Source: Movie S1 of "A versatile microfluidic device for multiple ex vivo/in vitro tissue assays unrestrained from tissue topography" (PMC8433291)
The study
The authors build a PDMS microfluidic device in which a valve presses a fresh piece of tissue against eight open microchannels, so that separate assays can be run on one sample. They test it mainly with opened mouse aortas.

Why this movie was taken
It belongs to the immune cell assay. A mouse descending aorta, opened to expose its inner surface (tunica intima), was perfused with 10 µg/mL E. coli LPS for 4 h and washed. The valve was then actuated and purified human neutrophils, stained with Hoechst (blue, DNA), were flowed through the microchannels. Flow was stopped and the device turned upside down so that unattached cells could fall away. Single fluorescence view from above; images were taken every 15 s according to the methods. The printed clock runs from 00:00:00 to 00:42:33 (read as h:min:s). Scale bar 100 µm. The yellow outline, red arrow and large bright blue bar at upper right are not explained in the text.

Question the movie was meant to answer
How do neutrophils behave over time on the inner surface of an LPS-exposed aorta?

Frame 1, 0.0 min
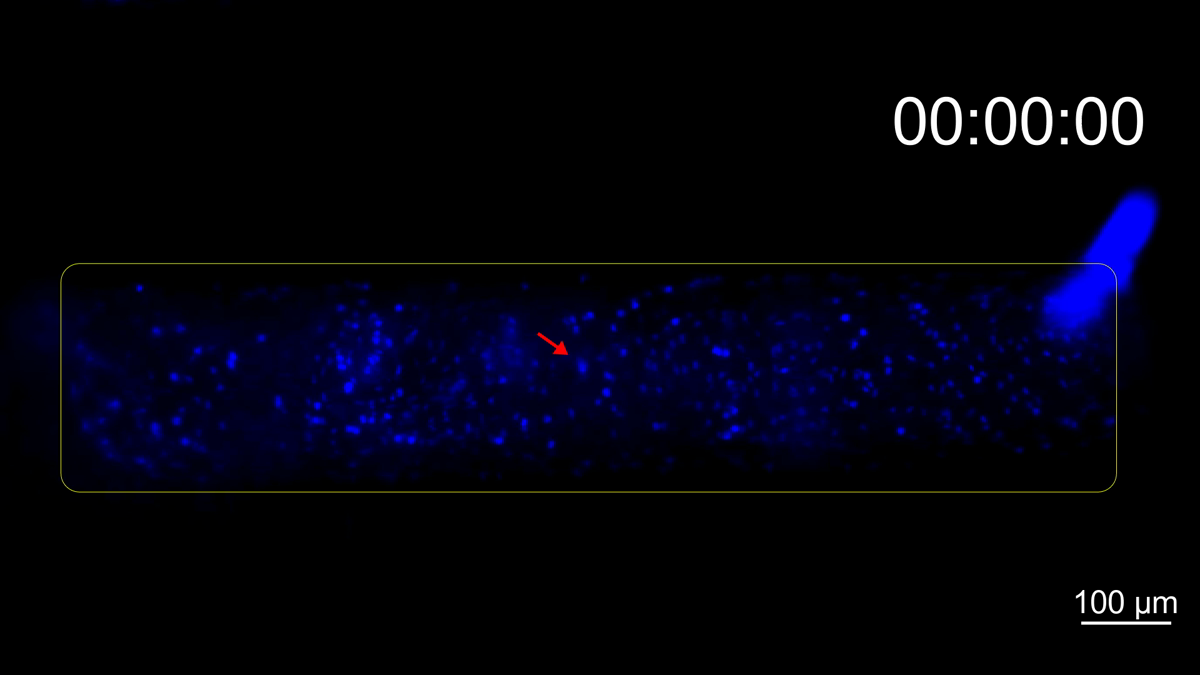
The system is an inflamed artery wall meeting neutrophils. The opened mouse aorta presents its endothelium, the thin cell sheet lining the intima, to human neutrophils delivered through a microchannel. From other work, LPS acts through TLR4 and NF-κB to make endothelial cells display selectins and ICAM-1 and release chemokines. Neutrophils are captured by selectins, arrest through activated β2 integrins, then polarize, crawl and may cross the wall. In the body this happens mostly in venules, because arterial shear opposes capture; stopping flow here removes that barrier. The movie asks what the neutrophils do after attaching.

At the start, hundreds of nuclei carry Hoechst along the channel strip, but they need not all be neutrophils. The strongly stained, compact ones, fewer than a third of those resolved, are probably neutrophils, most of them attached since the device was inverted to let loose cells fall away. The many fainter nuclei are spaced rather evenly, as in a tissue layer, so some are probably aortic cells that took up dye; others could be neutrophils at another depth. Dense groups beside sparser stretches could reflect patchy endothelial activation, uneven delivery or tissue contact. Cell outlines, leading edges and adhesion molecules are unseen, and dimness cannot be read as transmigration. Whether any cell is crawling must come from later frames.

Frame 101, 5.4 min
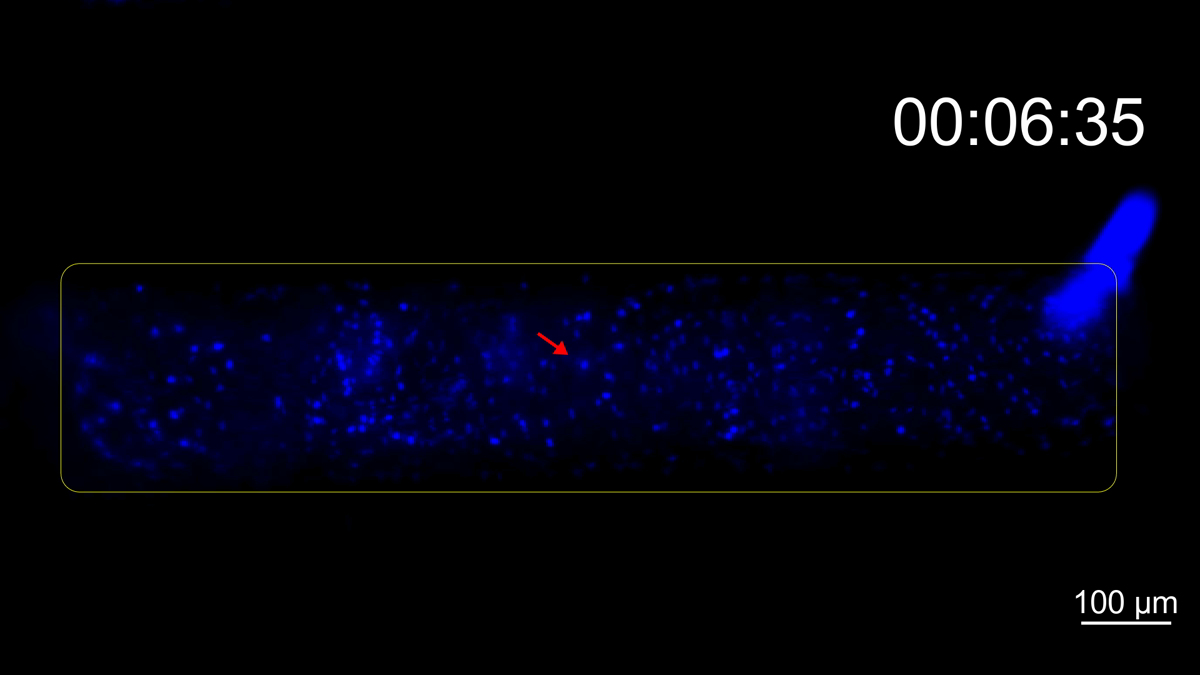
Some neutrophils are already crawling on the intima while others stay arrested. The clearest case lies toward the far end, where two strongly stained nuclei that began almost overlapping separate: one travels roughly 15-20 µm, about two cell lengths, at near 3 µm/min net, while its partner hardly moves. About a quarter of the strongly stained nuclei shift by more than 4 µm, including the one beside the arrow (about 5 µm), and near the arrow two neighbours end up closer together. The faint nuclei almost all keep their places, as expected if many belong to the tissue. Because the moving cells go in different directions beside fixed nuclei, tissue drift or residual flow cannot easily explain them; individual crawling probably does.

Underneath, integrins probably grip endothelial ICAM-1 while actin assembly pushes the cell front forward, though neither is visible. Most net progress is near 1 µm/min and the fastest near 3, slow beside the roughly 10 µm/min of neutrophils crawling in inflamed mouse venules [PMC4007766]. That suggests firm arrest or local probing, although back-and-forth paths are underestimated. The crowded patches persist without obvious recruitment or a shared direction, and transmigration remains unresolved.

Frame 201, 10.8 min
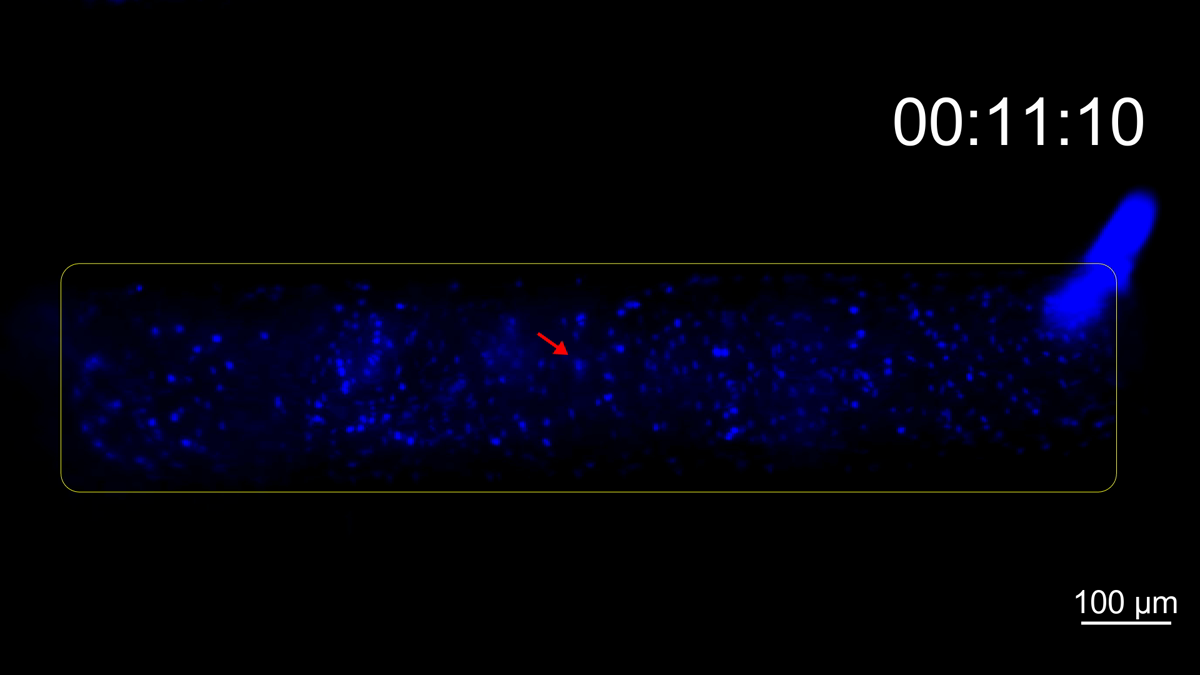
Individual neutrophils keep adjusting their positions while the population stays anchored to the intima. The nucleus beside the arrow shifts again, by about 6-7 µm and toward the far end, roughly 1.3 µm/min net. Two close nuclei near it crowd together until they nearly touch. The far-end cell that had left its partner continues about 9 µm further away from it, while many neighbours barely move. Cells that pause, wander and move again suggest that arrest is not permanent: neutrophils probably release and re-form integrin bonds as their actin-driven front and contractile rear take turns. The crowding pair may be meeting by chance, since no wider convergence is visible.

The arrowed nucleus has a dimmer core, but its total signal does not fall; the stain is spread over a larger, less compact shape. Nuclear reshaping, tilting or a slight focus change fits this better than loss of the cell into the wall. The dense patches persist without clear mass detachment or recruitment, which fits firm adhesion with local, uncoordinated crawling rather than a shared chemotactic response.

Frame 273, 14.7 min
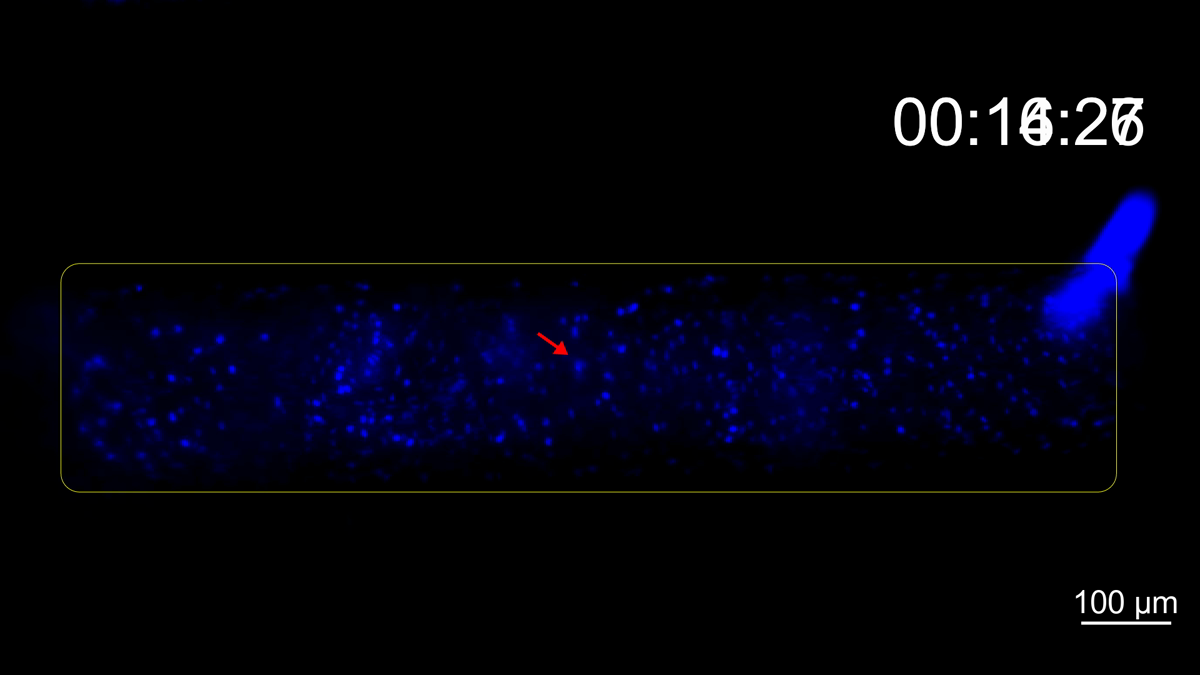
The neutrophils stay firmly attached and keep making small local moves, with no change in their overall behaviour. The arrowed cell, which had moved earlier, now barely shifts. A few strongly stained nuclei in the sparser stretch and the nearby dense patch are displaced by about 4-7 µm, while most towards the bright bar hold their places. In the dense patch, two nuclei that had been touching slide along each other and one begins to edge toward a neighbouring pair. This mixture suggests stop-and-go crawling: integrin grip probably stays strong enough to hold a cell, while local actin-driven pushing and rear release only occasionally move it. The dense patches neither disperse nor grow clearly, so there is still no sign of a shared guidance cue.

The arrowed nucleus is about as bright as at the start again. Its core brightness rises and falls within a minute or two, so these changes fit a tilting or reshaping nucleus, or small focus shifts, better than a one-way descent into the wall.

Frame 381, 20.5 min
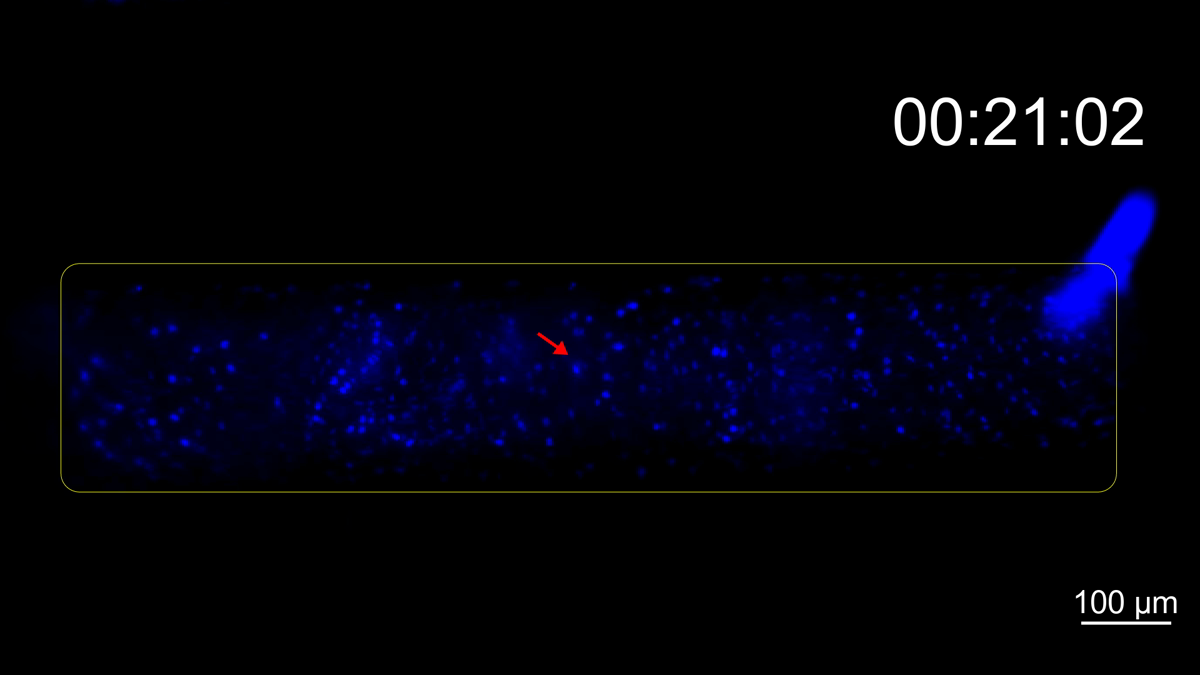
Several neutrophils now make longer advances on the intima while most remain held in place. In the half nearer the bright bar, a strongly stained nucleus that had earlier drifted away from its neighbour reverses and moves about 11 µm back toward it, near 2 µm/min net, with much of the distance covered in a few consecutive steps. Closer to the bar, another nucleus travels about 13 µm in a different direction, away from the cells around it. Near the far end, nuclei shift by several micrometres, and in the dense patch one nucleus leaves its former partner and settles against an adjacent pair. The cells still act individually.

Probably actin polymerization at the front, rear contraction and integrin turnover stay aligned long enough in these cells to carry them about one cell length, while others remain arrested. The reversal suggests that polarity is not fixed by a lasting external gradient; the front can re-form on another side of the cell.

The arrowed nucleus barely moves but looks compact and its core is brighter than at any earlier time. That argues against it having crossed the endothelium so far. The dense patches persist, without visible mass recruitment or loss.

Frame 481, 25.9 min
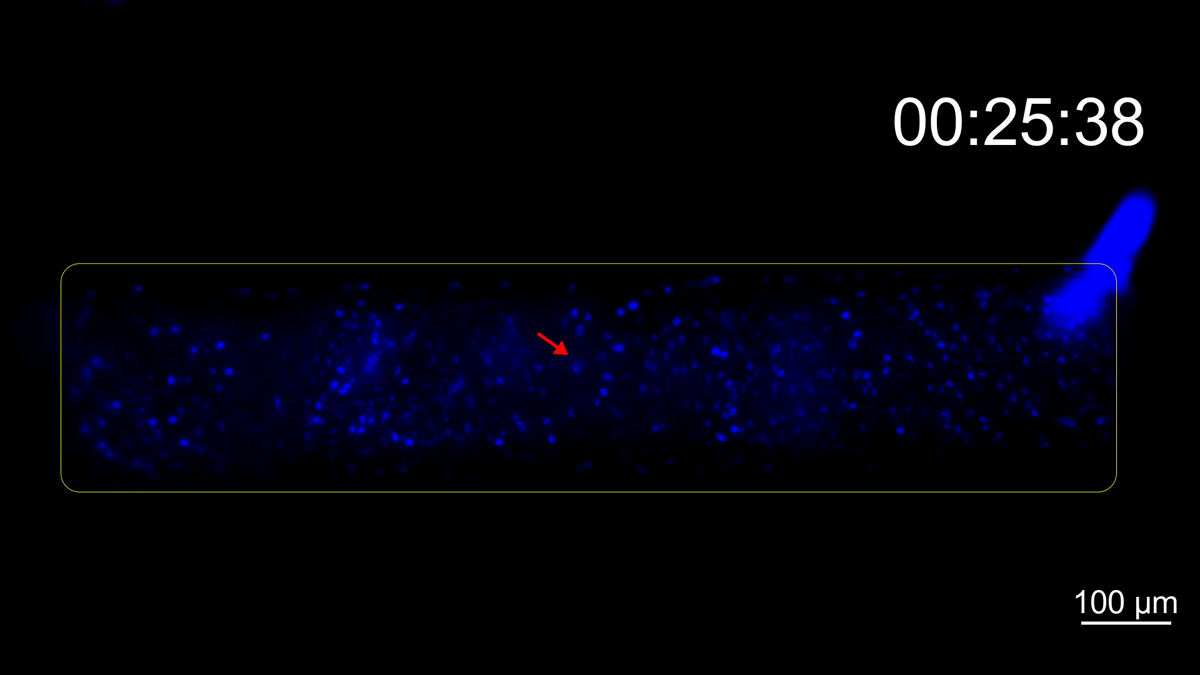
The neutrophils keep crawling in short bouts while most stay gripped to the intima. In the half nearer the bright bar, one of two closely spaced nuclei moves roughly 6-7 µm toward the far end over 4.6 min on the printed clock. Most of this seems to fall between about 22:21 and 24:19, after which it nearly stops. Its neighbour does not follow, so the gap between them widens. Near the far end, another nucleus shifts about 5 µm, while many nuclei around both barely move.

Cells that come close can therefore separate again, which argues against stable clustering or a relay signal such as LTB4, known to drive neutrophil swarming elsewhere. Probably each cell polarizes briefly, then stalls as its front collapses or its integrins hold.

The arrowed nucleus fades again without clear sideways movement. Descent into the wall could explain this, but its earlier dimming reversed, so tilt or focus remains as plausible. The dense patches persist.

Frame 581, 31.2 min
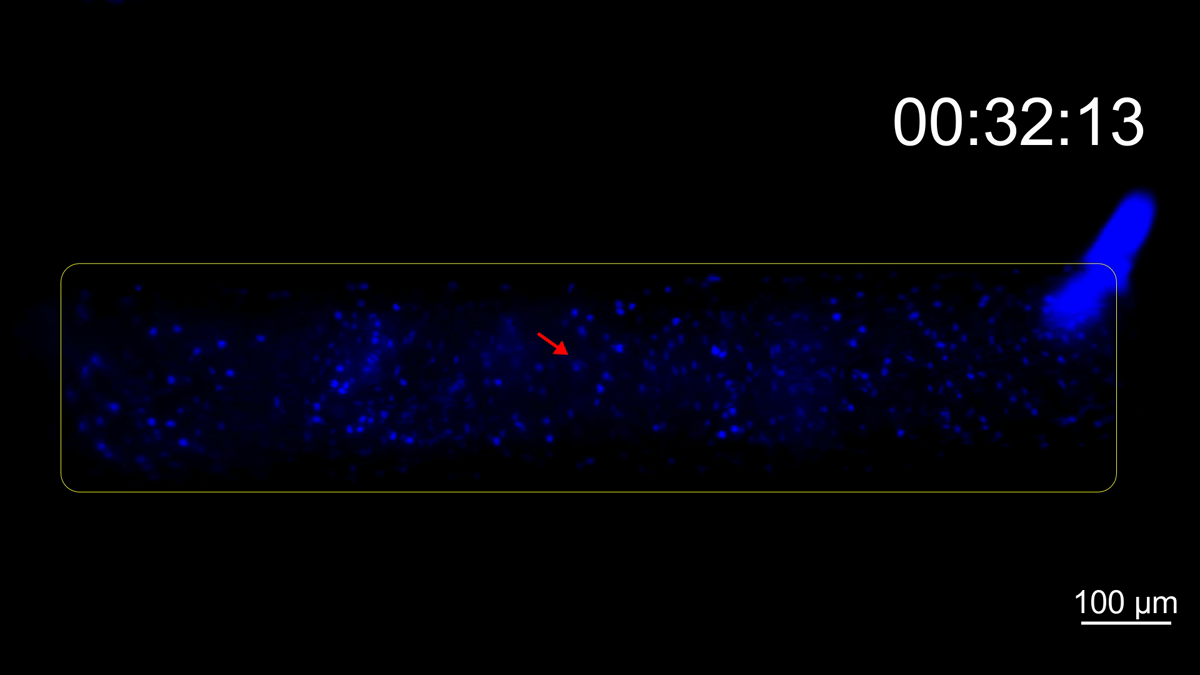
One neutrophil now makes a longer, fairly steady crawl while most of the population stays held on the intima. In the half nearer the bright bar, a strongly stained nucleus advances roughly 10 µm toward the far end over about 6.6 min on the printed clock (near 1.5 µm/min). Its strongly stained neighbour does not follow; it lunges the other way, ending about 7 µm from where it began, while the faint nucleus just beyond them stays fixed. Toward the far end, an isolated nucleus shifts about 5 µm, while others around it stay within a few micrometres.

Two adjacent cells moving in opposite directions beside a fixed nucleus fit crawling driven by each cell's own polarity; neither tissue drift nor a shared local gradient would separate them this way. A Rac-driven actin front and a RhoA-driven contractile rear probably carry each bout, with local differences in the endothelium possibly contributing.

The arrowed nucleus stays nearly in place and loses about a further quarter of its signal, more than typical nuclei lose, so its depth may be changing, but this is unresolved. The dense patches persist, and half an hour without visible mass loss supports durable adhesion, without evidence of swarming.

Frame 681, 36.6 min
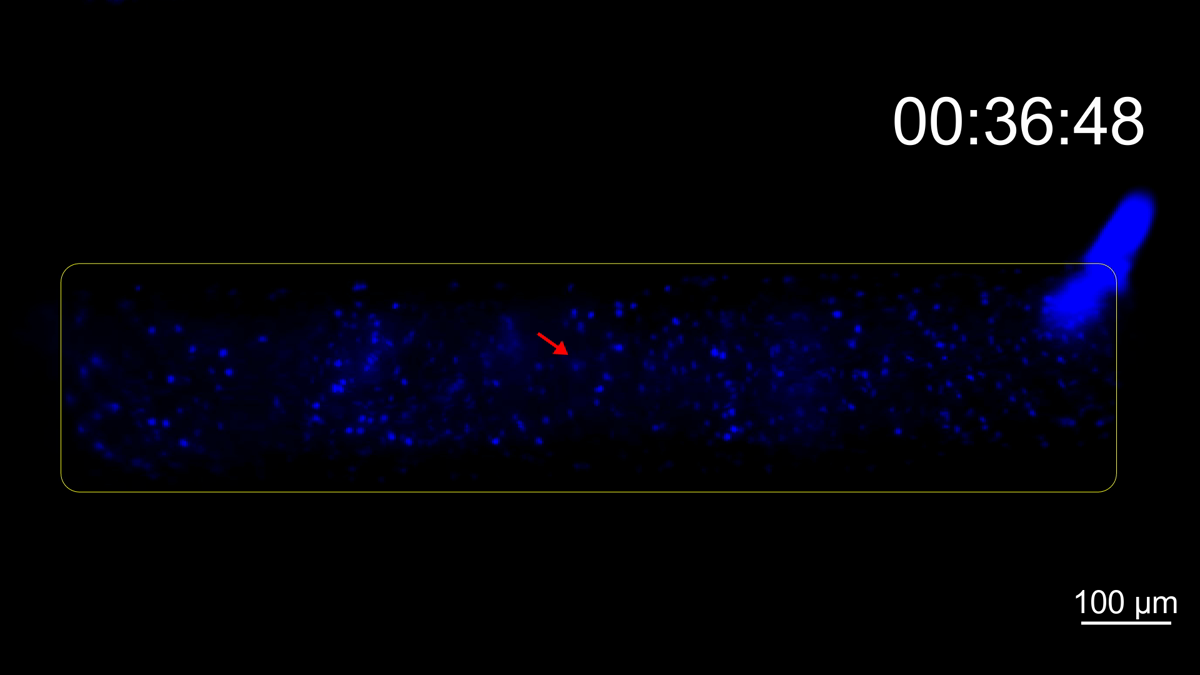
Crawling bouts continue on the intima, and one is fast. Across the channel from the arrow, a strongly stained nucleus that had wandered within a few micrometres moves about 12 µm toward the far end in two consecutive images, roughly one minute, then stops and stays there. That is near 10 µm/min, comparable with neutrophils crawling in inflamed venules elsewhere [PMC4007766], so slow net progress reflects long pauses and turns more than an inability to move fast. Toward the far end, another strongly stained nucleus advances roughly 10 µm toward a neighbour over 4.6 min on the printed clock, while that neighbour hardly moves. Between the arrow and the bright bar, one member of a close pair shifts about 6-7 µm in a different direction. Most neutrophils stay gripped in place.

With flow stopped, these unequal moves probably reflect each cell's own actin-driven front and integrin turnover; a sudden jump suggests a rear that lets go all at once. The approaches do not establish attraction, since earlier neighbours also separated and no wider convergence appears.

The arrowed nucleus becomes fainter still without clear sideways travel. It has faded more than most strongly stained nuclei, so bleaching alone is a poor explanation; sinking, tilt or local focus remain possible, and transmigration is still unproven. The dense patches persist.

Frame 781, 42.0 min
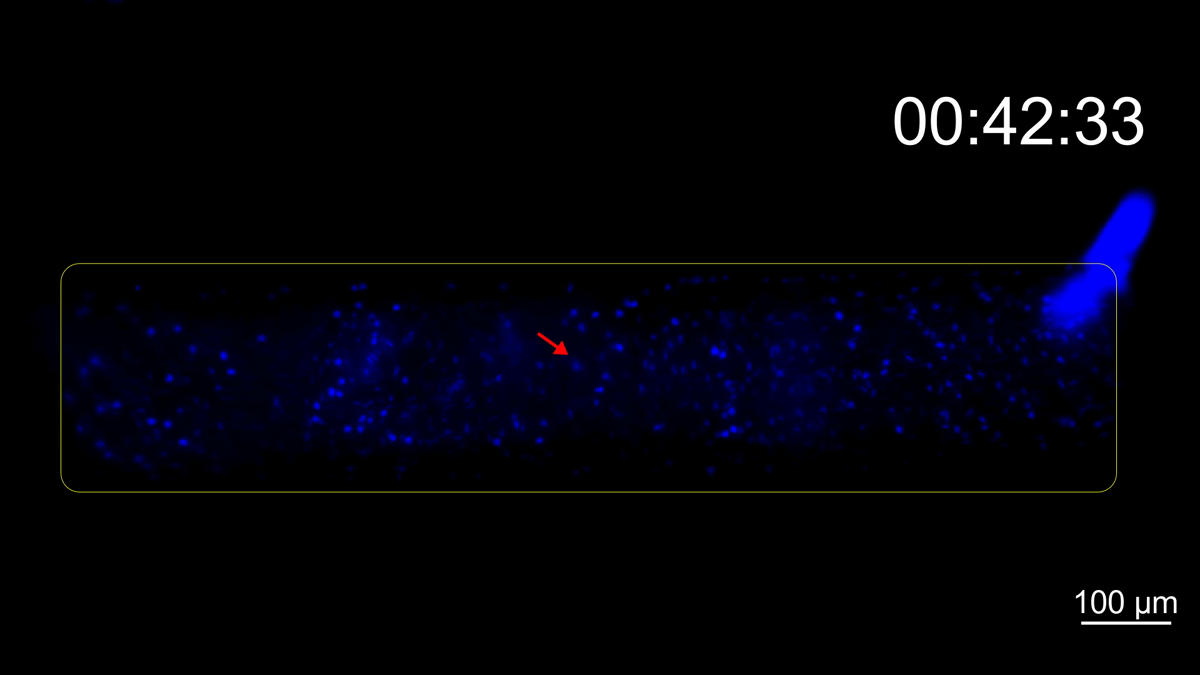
The neutrophils end the movie as they have behaved throughout: anchored on the intima, with some making short, independent moves. Fewer cells make net advances in this interval, yet the mobile nuclei still step at about 2 µm/min from image to image, as they have all along, so motility has not shut down; their steps mostly cancel. In and near the dense patches a few nuclei move about 5-6 µm, near 1 µm/min net. Near the far end, the members of the pair that separated early change their spacing by only about 3 µm.

The arrowed nucleus stays faint, at roughly half its starting signal, and nearly in place. Without a stained endothelial border or depth view, its dimming cannot be called transmigration.

Overall, nearly half of the strongly stained nuclei have moved more than 5 µm at some time, whereas almost all faint ones never moved, so some of the still nuclei are probably aortic cells rather than arrested neutrophils. There is no visible swarming or mass detachment. With flow stopped, resistance to arterial shear is untested. Inflamed endothelium probably supplies the adhesive ligands, but without an LPS-free comparison this movie cannot show that LPS caused the behaviour. Mouse ICAM-1 is reported to bind human LFA-1 [PMC5742583], so adhesion across species is plausible, though other receptor pairs may match less well.

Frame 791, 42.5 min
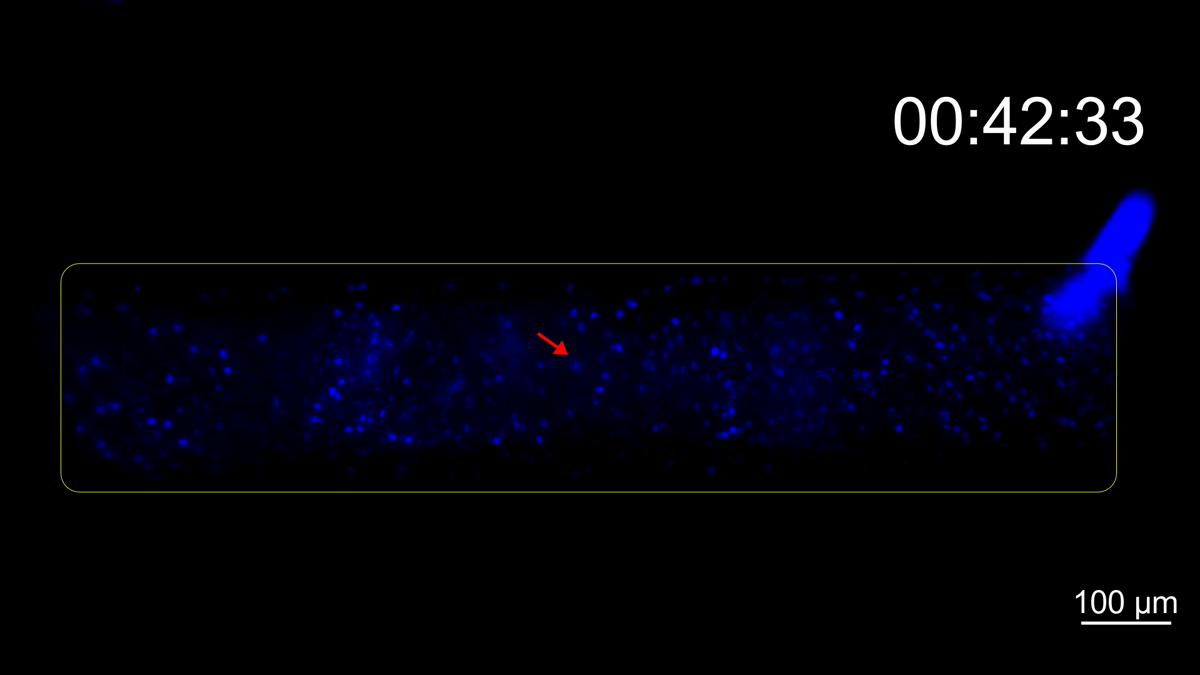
The neutrophils remain attached to the intima, and their overall behaviour does not change. Most nuclei, including the faint one beside the arrow, hold their places, and the dense patches persist. A few strongly stained nuclei differ by about 3-4 µm: one member of a pair near the far end now lies slightly nearer its partner, and one in the dense patch is displaced. These could be the last small steps of individual crawling, with integrin grip still restraining most cells, but shifts this small may also reflect a nucleus rocking inside a stationary cell or a small focus change.

The printed clock stays at 00:42:33 because it updates less often than the images; even spacing puts about half a minute between this image and the last. A 3-4 µm step in that time would be several µm/min, much faster than the net rates over minutes, which fits cells that step back and forth rather than cells that cannot move. The evidence still supports durable attachment with local, uncoordinated movement, and it leaves transmigration and LPS dependence unresolved.

